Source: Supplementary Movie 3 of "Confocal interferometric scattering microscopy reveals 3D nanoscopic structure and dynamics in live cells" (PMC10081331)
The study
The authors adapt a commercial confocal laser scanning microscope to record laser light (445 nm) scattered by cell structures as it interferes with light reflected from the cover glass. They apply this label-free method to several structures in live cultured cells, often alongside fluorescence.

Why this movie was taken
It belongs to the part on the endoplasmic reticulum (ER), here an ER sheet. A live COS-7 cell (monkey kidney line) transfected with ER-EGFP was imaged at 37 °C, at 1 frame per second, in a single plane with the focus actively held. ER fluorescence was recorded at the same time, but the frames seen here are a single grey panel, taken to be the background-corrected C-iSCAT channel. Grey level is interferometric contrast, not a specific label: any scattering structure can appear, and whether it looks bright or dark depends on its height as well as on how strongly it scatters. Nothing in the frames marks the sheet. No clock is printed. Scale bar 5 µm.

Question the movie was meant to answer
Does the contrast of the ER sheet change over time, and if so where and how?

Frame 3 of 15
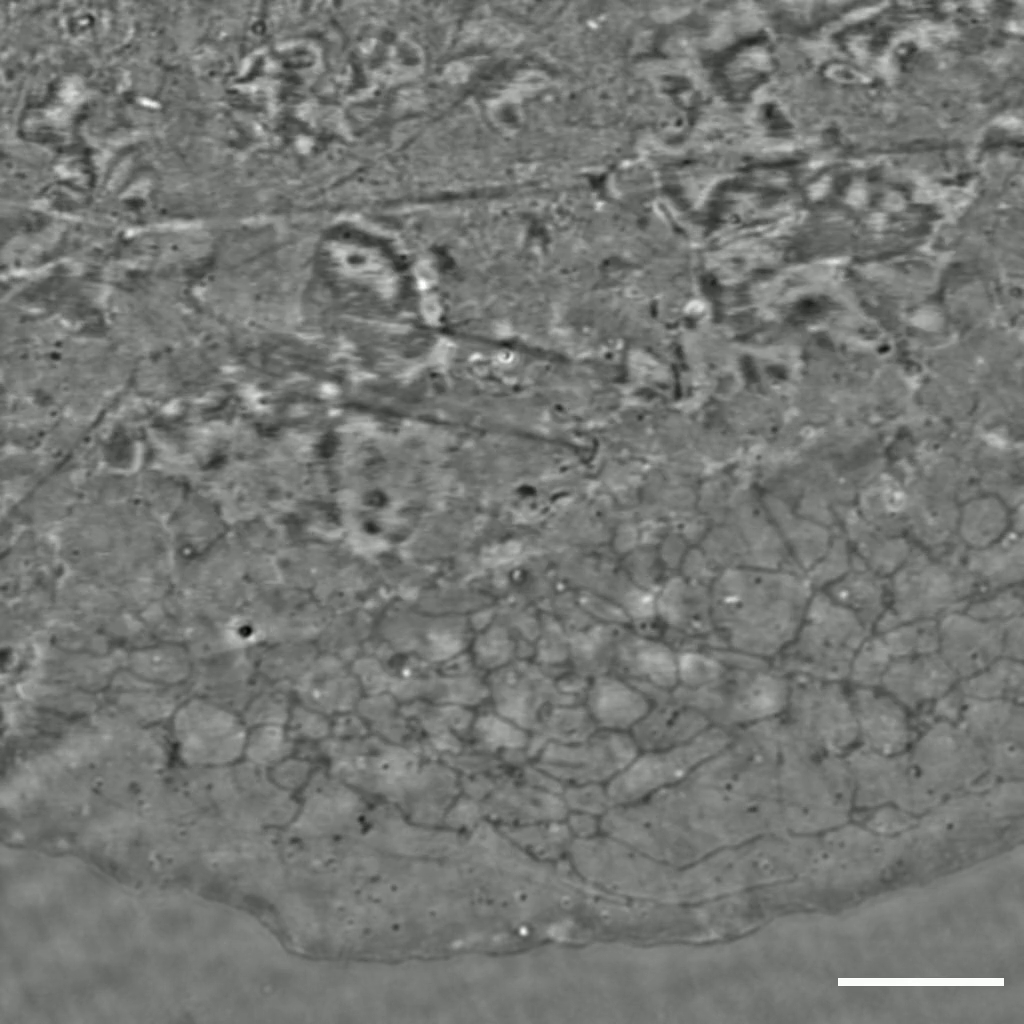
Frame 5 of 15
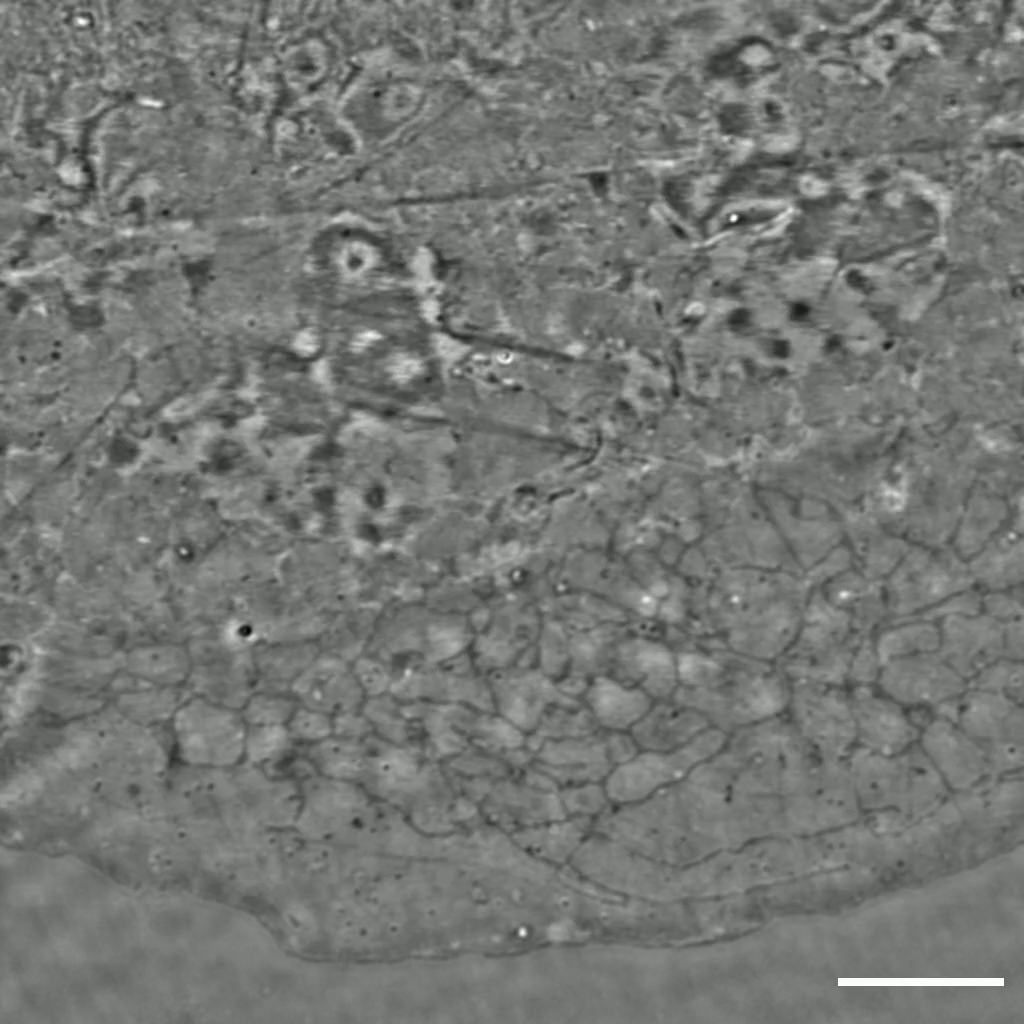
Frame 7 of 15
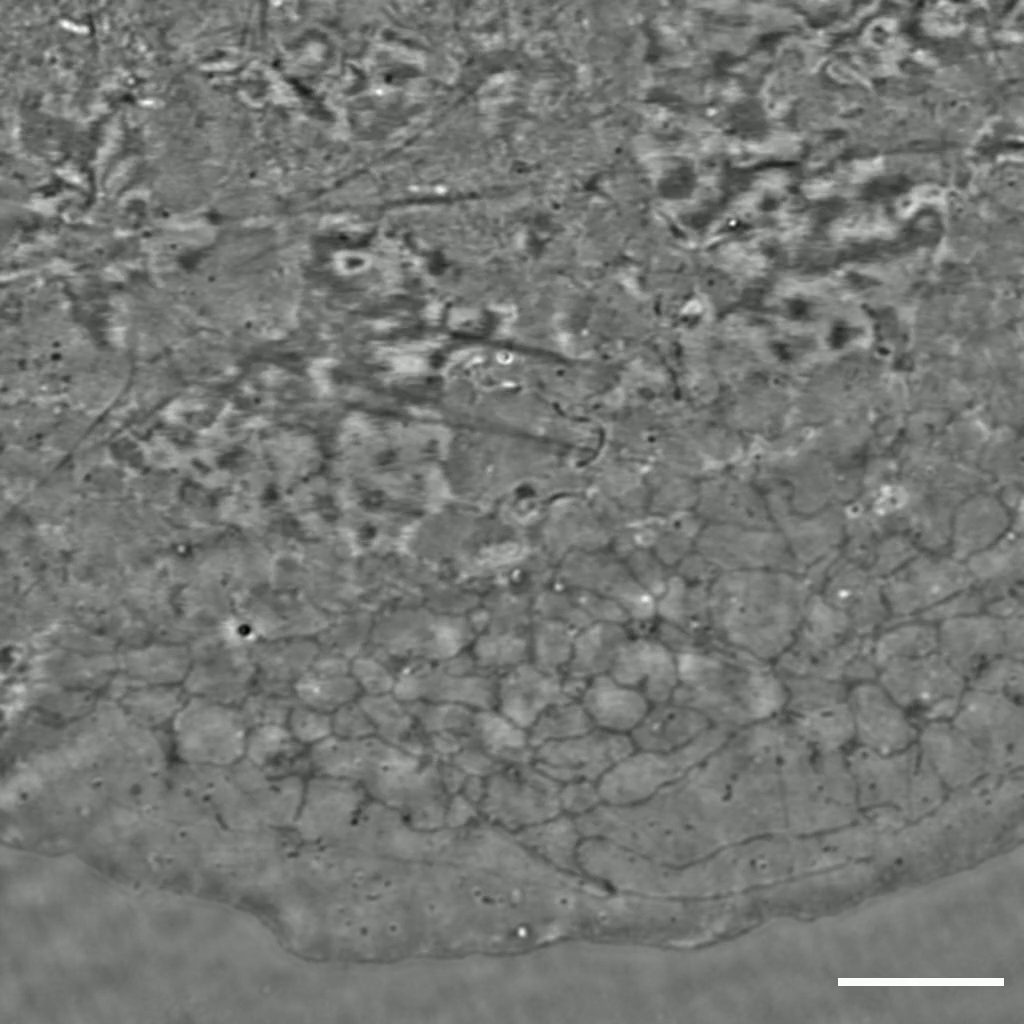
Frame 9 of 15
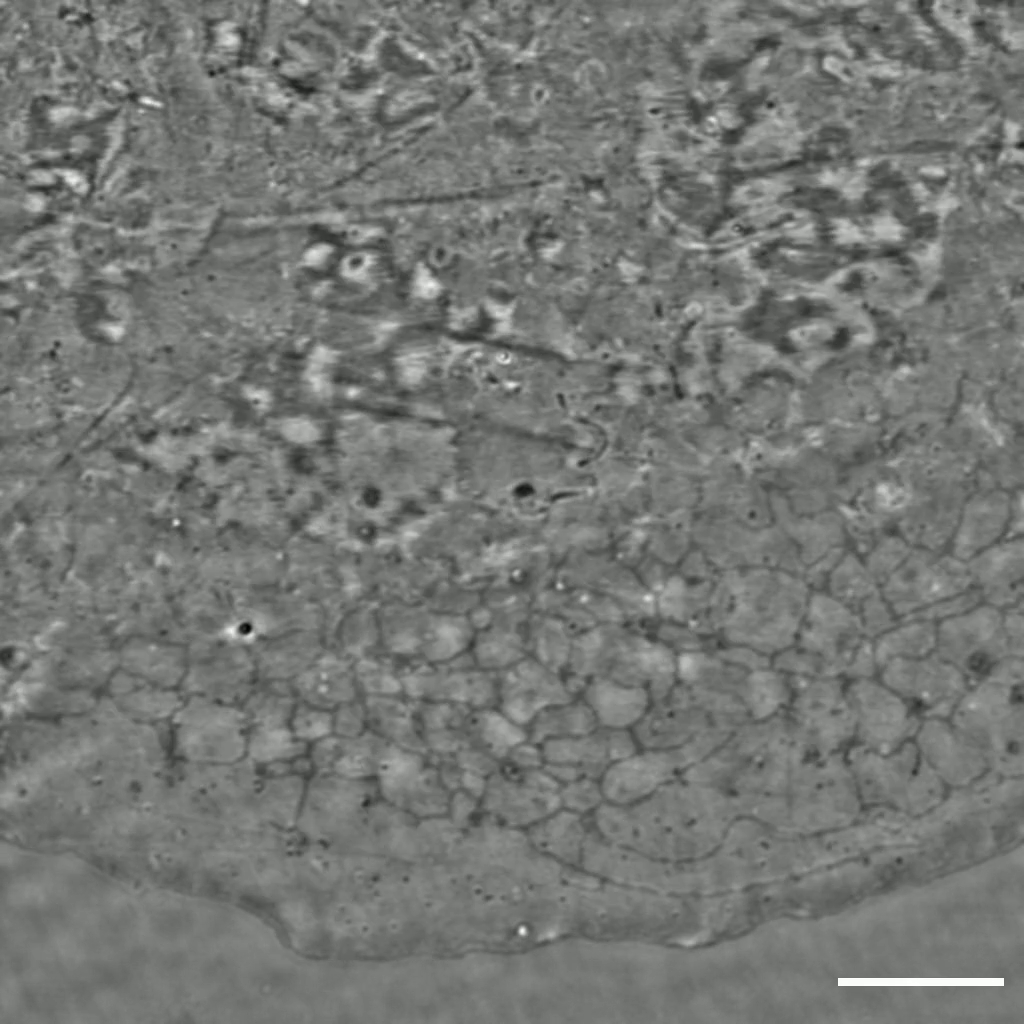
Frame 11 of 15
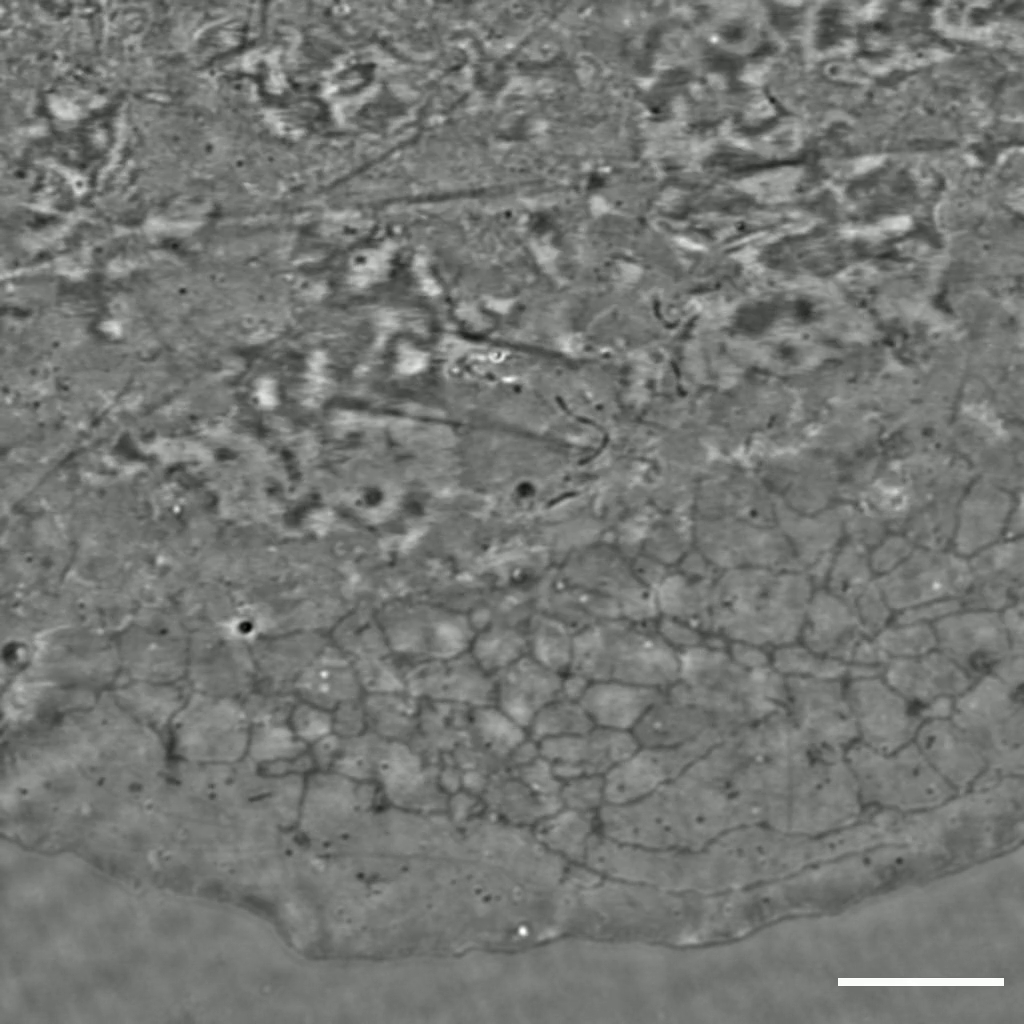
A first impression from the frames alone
A single organelle-like particle rests, runs about a micrometre inward, then stops, and its contrast changes near the start of the run. Seen: a compact dot, dark with a bright core, holds its place until about frame 7. It then shifts away from the cell edge by roughly 1.2 µm (read by eye from the close-ups) over about 4 s, and stays put from frame 11 to the end. Around departure it changes from a dark-rimmed spot to a mainly bright one. Rest, run and rest is not what flickering membrane does. The speed, roughly 0.3 µm/s, is within the known range for motor-driven vesicles. Inference: the particle may have changed height as it left, for example by lifting off a basal attachment. If so, the channel would report vertical release and lateral transport together. The notes do not mention this particle.

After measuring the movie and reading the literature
One vesicle-like particle pauses, runs, and brightens
One unlabelled vesicle-sized particle in a living cell jumped, paused for about four seconds, travelled about 1.3 micrometres inward and stopped again; its image brightened as it left the pause, but darkened on its earlier jump, so brightening does not reliably mark a departure.

What could not be tested comes first: no organelle, microtubule or ER label is visible in these frames, there is no focus stack, and the movie has one frame per second. Everything below concerns one particle in one cell.

Just below the spotted ER sheet sits a compact particle with a bright core and dark surround, followed through all fifteen frames. The first reader was right that it pauses, runs inward and stops. The run is 1.33 µm between frames 7 and 11, slowing from 0.45 to 0.18 µm/s. Drift is at most 75 nm, and a neighbouring dot moves only 13-63 nm per frame. Frames 8, 9 and 10 each hold it at an intermediate place with no competing spot, so a swap between two particles is unlikely. The reader missed a 0.89 µm jump between frames 2 and 3, and the middle pause is restless, with 55-273 nm steps.

The contrast change is real at the second departure: the core more than doubles in one frame and stays bright, while the dark surround weakens over several seconds. About a third of the ring's change comes from a falling local background. At the first departure the change was opposite: the core dimmed and the ring darkened. So 1 of 2 departures brightens, and contrast also varies at rest. That weakens the reader's lift-off idea. Height may well change, but neither its direction nor a basal attachment can be read from this channel.

A dark thread joins the particle to a corner of the ER sheet in frames 4-8 and is gone by frame 9. It may be an ER tubule. Yet the surround was dark before the thread appeared, the thread outlasted departure by a frame, and other directions were equally dark, so it is a lead only.

In three other movies no convincing repeat was found. One large dark body in Movie 8 moved about 1.8 µm without changing contrast. The search is insensitive: it did not return the paper's own moving vesicle in Movie 4.

The paper shows a vesicle transported on microtubules (Fig. 4h) and reads contrast as height for a coated pit (Fig. 5), but does not mention this particle; Fig. 3 concerns the sheet. The nearest known work tracked labelled endolysosomes that pause about six seconds and shift some 70 nm in height during off-axis runs. Stop-and-go cargo without labels in COS-7 is also published, as is ER tethering of endolysosomes. This is one more example of a known kind.

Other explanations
1. Two particles, one fading as another appears: 0.04 for the 7-11 run. For: 1 s gaps. Against: intermediate positions in frames 8, 9 and 10, one spot each. For the 2 to 3 link alone: 0.12. 
2. Random walk: 0.04. For: restless pause. Against: the control dot steps 13-63 nm; none of the other 20 long tracks passes the search. 
3. Drift, refocus or display scaling: <0.02 for motion; about 0.05 for contrast. For: local background fell about 9 levels. Against: drift <=75 nm, stable mean/SD, control dot without a step. 
4. The dark surround is mainly a touching ER tubule end: 0.25. For: line and dark ring largely coincide in frames 4-8. Against: ring is already dark in frame 1 (-32) with no line; line is still strong in frame 8 after the particle has moved 450 nm; the core brightens too. 
5. The thread is a microtubule, fold or chance background, not ER: 0.45. For: equally dark directions exist in every frame, end point chosen by eye. Against: follows the particle for 5 frames; the paper gives about 2% contrast for microtubules and 12% for ER tubules.

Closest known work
Nearest: PMC5482975 (opened, passages): endolysosomes pause about 6 s at microtubule intersections, then pass or switch, with off-axis runs shifting 73±42 nm in z; same kind of event, but with labels and mapped microtubules. Left as new: only one unlabelled example beside an ER sheet. 
PMC10081331 (source, opened): label-free vesicle transport in COS-7 and contrast as height; not this event. 
PMC10645962 (opened, passages): iSCAT of unlabelled cargo in COS-7 with stops, turns and runs; says vertical position is hard to measure in crowded cytoplasm. 
PMC5638882 (opened, passages): vertical transport, pause, then lateral run of a nanorod cargo. 
PMC9035719 (opened, passages): 3D endocytic tracking, quasi-2D directed runs. 
PMC12937800 (opened, passages): pauses are active, compatible with the restless pause here. 
PMC8316374 (opened, passages): ER tethering by SNX19 restricts endolysosome motility. 
PMC11544927 (opened; only references matched).

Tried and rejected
Drift and display scaling (rejected for motion); two-particle handover in the 7-11 run (rejected); sheet flicker (rejected, compact single spot). A fixed dark-line test from the pause position is also strongest in frames 5-8 (-17 to -23) but is not zero in frames 1-4 or 9 (-9 to -14), so the thread's onset is uncertain. Scripts at checks returned nothing and were rerun. No height was computed, since no calibration applies to this 8-bit video. My earlier draft tied brightening to departure; the opposite change at the first departure made me withdraw that.

